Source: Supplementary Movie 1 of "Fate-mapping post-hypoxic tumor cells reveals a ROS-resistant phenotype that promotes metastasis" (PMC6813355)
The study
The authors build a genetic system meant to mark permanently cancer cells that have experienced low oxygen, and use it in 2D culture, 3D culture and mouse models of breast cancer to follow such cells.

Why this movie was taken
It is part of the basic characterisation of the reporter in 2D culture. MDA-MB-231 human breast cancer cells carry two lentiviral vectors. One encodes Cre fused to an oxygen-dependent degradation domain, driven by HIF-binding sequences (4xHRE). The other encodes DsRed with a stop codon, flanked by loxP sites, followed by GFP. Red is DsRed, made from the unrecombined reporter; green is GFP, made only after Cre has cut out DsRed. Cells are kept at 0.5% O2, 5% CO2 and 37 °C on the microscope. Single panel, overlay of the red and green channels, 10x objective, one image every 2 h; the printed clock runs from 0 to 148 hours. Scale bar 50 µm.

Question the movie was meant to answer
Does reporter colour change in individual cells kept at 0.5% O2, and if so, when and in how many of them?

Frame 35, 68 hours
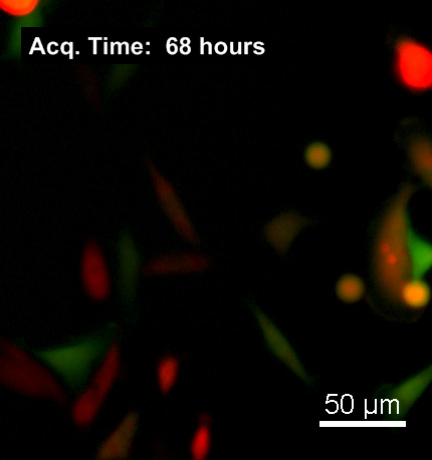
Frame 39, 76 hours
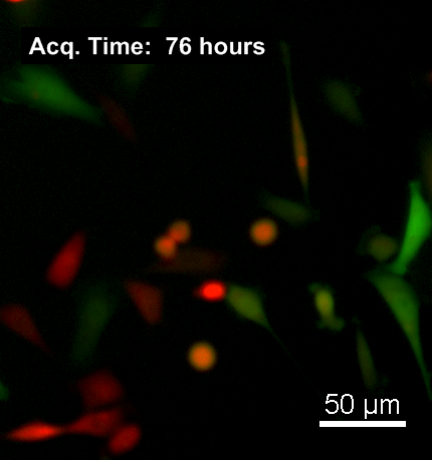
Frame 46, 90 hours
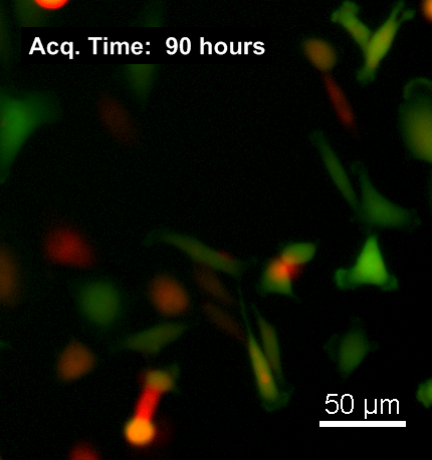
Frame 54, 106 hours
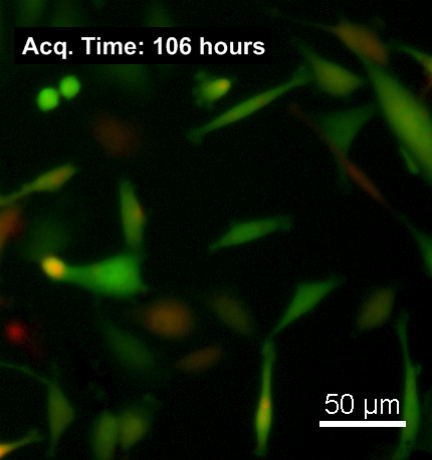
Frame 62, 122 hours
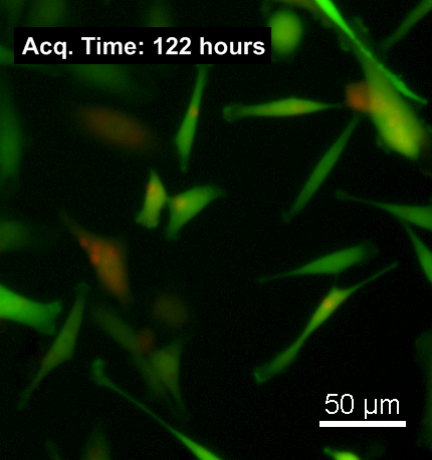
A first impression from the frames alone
The last DsRed-only cells may be lost as well as converted, so GFP dominance could partly reflect selection. Seen: a compact DsRed-bright cell right of centre is round at 84 h, lens-shaped at 88 h and ragged on top of GFP cells at 90 h; by 92 h, one interval later, no comparably DsRed-bright cell is near. At the left edge, a DsRed-bright cell at 96 h is compact at 100 h, and only small or clumpy DsRed bodies are there at 104-106 h. Inference: some unswitched cells die, detach or are engulfed. The notes attribute the shift to conversion, GFP-cell division and migration. Loss of weak HIF responders would raise the GFP fraction without any new recombination. Sudden spreading, or exit across the edge, could also explain the disappearances.

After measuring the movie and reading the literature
Two red cells vanish; selection is not shown
Two of the last unswitched red cells drop out of view in a low-oxygen movie, but the fate of neither can be told at one image every two hours, so the movie neither shows nor rules out that green cells take over partly because red ones die.

The question is whether the last unswitched, DsRed-only breast cancer cells at 0.5% oxygen are lost and not merely converted, so that green dominance would partly reflect selection. The test this needs, a fate and death rate for each colour, could not be made: there is no death marker, no brightfield and one small field imaged every 2 h. My automatic comparison of disappearances by colour proved invalid on rechecking, with all 3 late red flags false, and carries no weight.

Two of two named cells drop out of view; the fate of neither is known. The right-of-centre cell is motile and alternates between lens and round shapes. Its 'ragged' appearance at 90 h is overlap with two GFP cells, with integrated red as before (77 against 80 thousand units). By 92 h that red has left the neighbourhood, including discs 80 and 100 pixels in radius, so it did not simply spread. It had shown no clear gain of green. It either died and lifted off or moved about 46 um or more in one interval, faster than its earlier tracked steps; no debris is seen. The left-edge cell is a full-sized red cell at 102 h, about 20 um from the border, and only then is lost among overlapping cells; an orange cell comes in at that border at 110 h. Exit, overlap, conversion and death cannot be told apart.

Conversion in place was measured in one cell: red steady, green rising from 33 to 51 over 16 h. A second is seen by eye only. The one unmistakable death I found is a switched cell carrying both colours at 128-136 h, after red-only cells were nearly gone. A bright red cell at upper right that turns granular at 66 h may be a further red loss. None of these is a rate.

The source paper uses the movie only for switching kinetics. Its supplementary flow cytometry shows 84% of cells double-positive at day 5 and DsRed-only cells falling from 11.5% to 8.85% to 0.58% at days 5, 7 and 10. Green cells still holding red protein are recent converts, which favours conversion as the main route, but flow counts survivors. The paper reports poorer survival of DsRed+ cells under oxidative, suspension and shear stress, a different setting. HIF imaging elsewhere links prolonged HIF, not weak HIF, to death.

I conclude that the two losses are real as disappearances from view and of unknown cause. Selection is an untested caveat, about one in eight as a material contributor, and of low interest.

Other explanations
Selective death of DsRed-only cells (about 12% as a material contributor). For: the first cell's red left the neighbourhood within 2 h without prior conversion; a large DsRed-bright cell at upper right turns granular at 66 h and is lost at the right edge by 72 h, a possible third loss; a red particle adheres to a GFP cell at 102-128 h and could be debris; tumour-derived DsRed+ cells die more under H2O2, suspension and shear in the paper. Against: no fragmentation seen in either named cell; the 1 unmistakable death I found is a GFP+/DsRed+ cell that rounds at 128-132 h, fragments at 134 h and falls from 206 to 41 x10^3 red in a 60-px disc. I did not search every cell for deaths, so 1 versus 0 is not a rate, and it falls after red-only cells were nearly gone.
Detachment without colour bias (part of the 45% for cell one). For: abrupt loss with no debris. Against: no brightfield or z information.
Engulfment by GFP cells (under 5%). For: overlap at 90 h. Against: red is undiminished at 90 h and absent from those GFP cells at 92 h; engulfed DsRed should remain bright for hours (established knowledge).
Exit across the border (left cell 50%; right cell about 20%, nearest edge about 149 px or 86 um). For: the left cell sits 20 um from the edge and orange-red material stays there. Against: identity is lost between frames.
Sudden spreading (under 5% for cell one). Against: integrated red is not conserved in discs up to 100 px.
Conversion of the left cell (20-25%). For: an orange cell reappears at the same border 8 h later. Against: another orange cell already lay beside it at 102 h.
Display artefact (under 5%). Red clips in bright cells and the movie is compressed, but neighbours are unaffected between 90 and 92 h.

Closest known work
Nearest: PMC6813355 (source, opened): same cells and reporter; DsRed+ cells less resistant to ROS, suspension and shear than GFP+. What is left as new is only the untested possibility that unswitched cells die faster during 0.5% O2 culture.
PMC8449249 (opened by passages): same reporter; Ki67 not significantly different between DsRed+ and GFP+ tumour cells; no death of unswitched cells in culture in the passages read.
PMC8583122 (opened by passages): same reporter; GFP+ cells more resistant to doxorubicin and paclitaxel and enriched after treatment; selection by drug, not by hypoxia alone.
PMC7406318 (opened by passages): a different hypoxia lineage reporter (H1299); post-hypoxic cells proliferate faster in vivo but at equal rates in vitro; tests proliferation, not death.
PMC3937633 (opened by passages): single-cell HIF imaging at 1% O2 in HeLa and others; transient HIF pulses prevent death and prolonged HIF promotes it through p53 targets, the opposite direction to 'weak responders die'.
PMC12409416 (opened by passages): intrinsic single-cell heterogeneity of the HIF response in clonal cells; supports late responders, does not test death in the passages read.

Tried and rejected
Comparing disappearance by colour: flagged 19 of 86 DsRed-only, 21 of 55 GFP and 12 of 20 double-positive observations. On rechecking my own results this test is not valid as a comparison. The 3 red-only flags after 44 h are false: two fall on the centre-left cell and one on the right-of-centre cell at 84 h, and both were still there in the next frame. The real loss of the right-of-centre cell at 90 h was put in the double-positive class because GFP cells overlapped it. The left-edge cell and the bursting cell lay outside the area tested. It says nothing about relative death.
Spreading or dimming in place for the first cell: rejected, red lost from discs up to 100 px. Fragmentation at 90 h: rejected, integrated red unchanged from 88 h. Automatic tracking of a second stationary dim red cell failed. The bright DsRed cell at upper right: exit or death not separable. Whole-field red and green totals include cells entering and leaving. Not done, and not possible with these data: full fate census, death marker, second field. Five of ten searches used.

